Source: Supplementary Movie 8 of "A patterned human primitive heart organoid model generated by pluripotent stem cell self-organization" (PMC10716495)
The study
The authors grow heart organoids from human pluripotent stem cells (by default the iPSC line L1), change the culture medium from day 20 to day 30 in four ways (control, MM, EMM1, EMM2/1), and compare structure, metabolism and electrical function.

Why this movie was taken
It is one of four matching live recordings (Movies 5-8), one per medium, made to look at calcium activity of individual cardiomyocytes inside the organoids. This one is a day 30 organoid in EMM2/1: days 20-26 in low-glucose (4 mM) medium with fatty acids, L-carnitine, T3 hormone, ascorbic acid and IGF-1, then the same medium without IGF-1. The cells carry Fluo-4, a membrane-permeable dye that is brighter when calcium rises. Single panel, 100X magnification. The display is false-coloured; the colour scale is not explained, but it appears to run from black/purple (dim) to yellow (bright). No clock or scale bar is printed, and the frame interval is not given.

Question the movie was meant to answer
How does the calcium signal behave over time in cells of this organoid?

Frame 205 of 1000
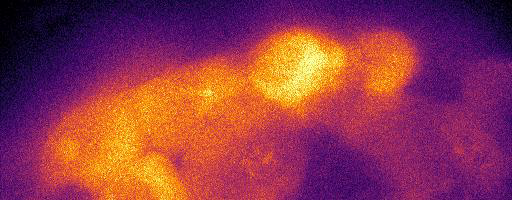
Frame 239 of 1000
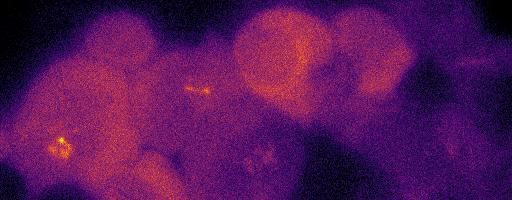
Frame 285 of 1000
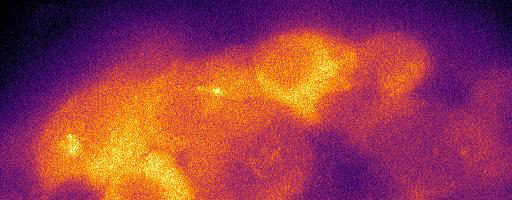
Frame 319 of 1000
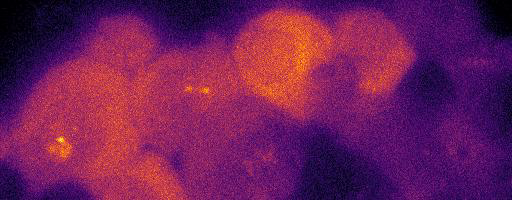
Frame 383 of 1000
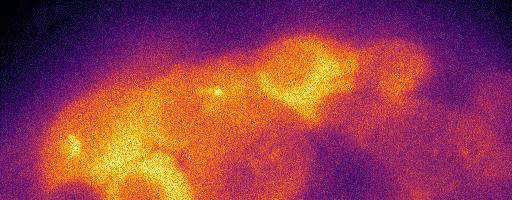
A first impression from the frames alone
One step-like slowing of the beat between the third and fourth beats. The first two intervals are about 76 and 80 frames; from the fourth beat on all are near 100, drifting to about 104. The kymograph shows a jump with no intermediate beats. A single lengthening would suggest a pause, but persistence suggests a new pacemaker rate or a switch of leading site. The matching recordings, according to the summary, show no such shift. Gradual cooling or dye effects would more naturally give a ramp, although a threshold effect is possible.

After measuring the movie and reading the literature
Two early quick beats in a heart organoid
In one 10-second film a lab-grown heart tissue made two cycles of about 0.8 second and then eight of about 1 second, and the flat calcium level before the first beat suggests that it had been beating slowly just before, so this looks more like a brief run of quick beats than a lasting change of pacemaker.

What cannot be tested comes first. This is one transition in one 10-second film of one organoid; no second EMM2/1 calcium movie exists, timestamps and illumination history are missing, and the pacemaker may lie outside the small field. The cause is therefore untested.

The rhythm change is real. Two cycles of 76 and 81 frames are followed by eight of 97-106, about 0.8 and 1.0 s at the stated 100 frames per second. Both early cycles are the shortest in 44 of 44 measurable regions. The calcium transient keeps its length and decay, so a changed frame rate or missing frames is unlikely. Only the rest between beats lengthens. Ten intervals cannot tell a step from a quick relaxation.

The reading of a lasting new pacemaker state is not supported. Before beat 1 the calcium level is flatter than before beats 2 and 3, and lower than before any later beat, in 56 of 56 regions. Matching this stretch to later decays implies that the unseen preceding interval was about 99 frames or more (template range 76-111, most at their ceiling). The same method recovers known times in this film to within a few frames, and the rhythms of the Control, EMM1 and, less precisely, MM movies. So the sequence was probably slow, two quick cycles, slow. The order in which the field lights up is similar in quick and slow beats; beat 2 deviates most, but slow beat 4 nearly as much, so the deviation does not follow rate.

Some evidence goes against simple variability. The later beats are regular, and none of five other measured movies shows a lasting shift, although EMM1 has one early beat. The opening baseline is lower than the next decays would reach, which suits a longer pause or a recording-onset effect. I therefore give ordinary variability about 0.5, an onset or rebound speed-up 0.3, and a lasting pacemaker change 0.13.

The paper describes regular transients at about 1-1.5 Hz, which covers both rates, and shows two beats for this medium; its other calcium panels and supplements do not show the change. Mouse cardiomyocyte cultures are reported to have occasional sequences of short intervals and pauses (PMC9541716), and human stem-cell cardiomyocytes generally vary in beat rate (PMC6773847). What remains new is only this instance, so interest is low.

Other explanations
1. Brief speed-up tied to the start of recording (light, handling) or rebound after a pause, relaxing over a few beats: about 0.3. For: first cycles of the file, after an unusually low flat baseline in 56 of 56 regions; saturating fit tau about 2 beats; peaks fall 122.5 to 116.6 and baseline rises 51.6 to 66. Against: 0 of 3 other calcium movies show it; time of light onset undocumented. Not testable here.
2. Lasting change of pacemaker rate or leading site: about 0.13. For: eight of eight later intervals stay long. Against: implied long interval before beat 1; local order unchanged, with beats 1-3 sharing the same earliest blocks as later beats. Measured against a strict 'no change': beat 2 has the lowest correlations (down to 0.893 with beat 11) and the largest deviation from the late map (0.41 frames rms); but slow beat 4 deviates nearly as much (0.39) and quick beat 3 little (0.16), so this does not follow rate. A distant site, outside the 100X field, is untested.
3. Cooling, bleaching or run-down: about 0.04. Fits the later drift of about 1 frame per beat, not 81 to 100 in one cycle.
4. Changed frame interval, dropped or spliced frames: about 0.03. Against: constant transient length and continuous decays.

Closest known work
Nearest, opened (targeted passages): PMC9541716, murine ventricular cultures on electrode arrays, 15 min recordings, with irregular intervals including occasional sequences of short intervals and longer pauses, and abrupt changes of origin. Same: a spontaneous run of short intervals. Differs: mouse monolayer, electrical, more irregular, with origin changes not seen here.
PMC6773847, opened (targeted passages): states that human ESC- and iPSC-derived cardiomyocytes generally show beat rate variability, citing Mandel 2012 (not opened). Same: cell source. Differs: a drug study.
PMC5684290, abstract only: in a model, the more stable cell rather than the faster one sets the rhythm.
PMC9332902, abstract only: phototoxicity of voltage and calcium dyes; background to the light rival.
What is left as new: only the instance, one short run in one EMM2/1 heart organoid.

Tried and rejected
Frame-rate change, repeats, splices. Colour scale: result holds after approximate inferno inversion, but colours lie a mean 12 units from that map, so intensities are relative. Drift: diastolic shifts at most 0.15 px. Change of local activation order: limited by every second frame decoded and by contraction. Step against exponential: undecided. A first version of the elapsed-time matcher gave 63 instead of 53 for EMM1 and missed its premature beat, because its templates began too late; with suitable template starts it gave 54. The matcher is noisier in MM (errors up to 14 frames) and was not retested on the premature beat specifically. My exponential extrapolation of 107-117 frames is unvalidated and not relied on. Ten literature searches (titles and abstracts) found no step-like rate change in heart organoids.

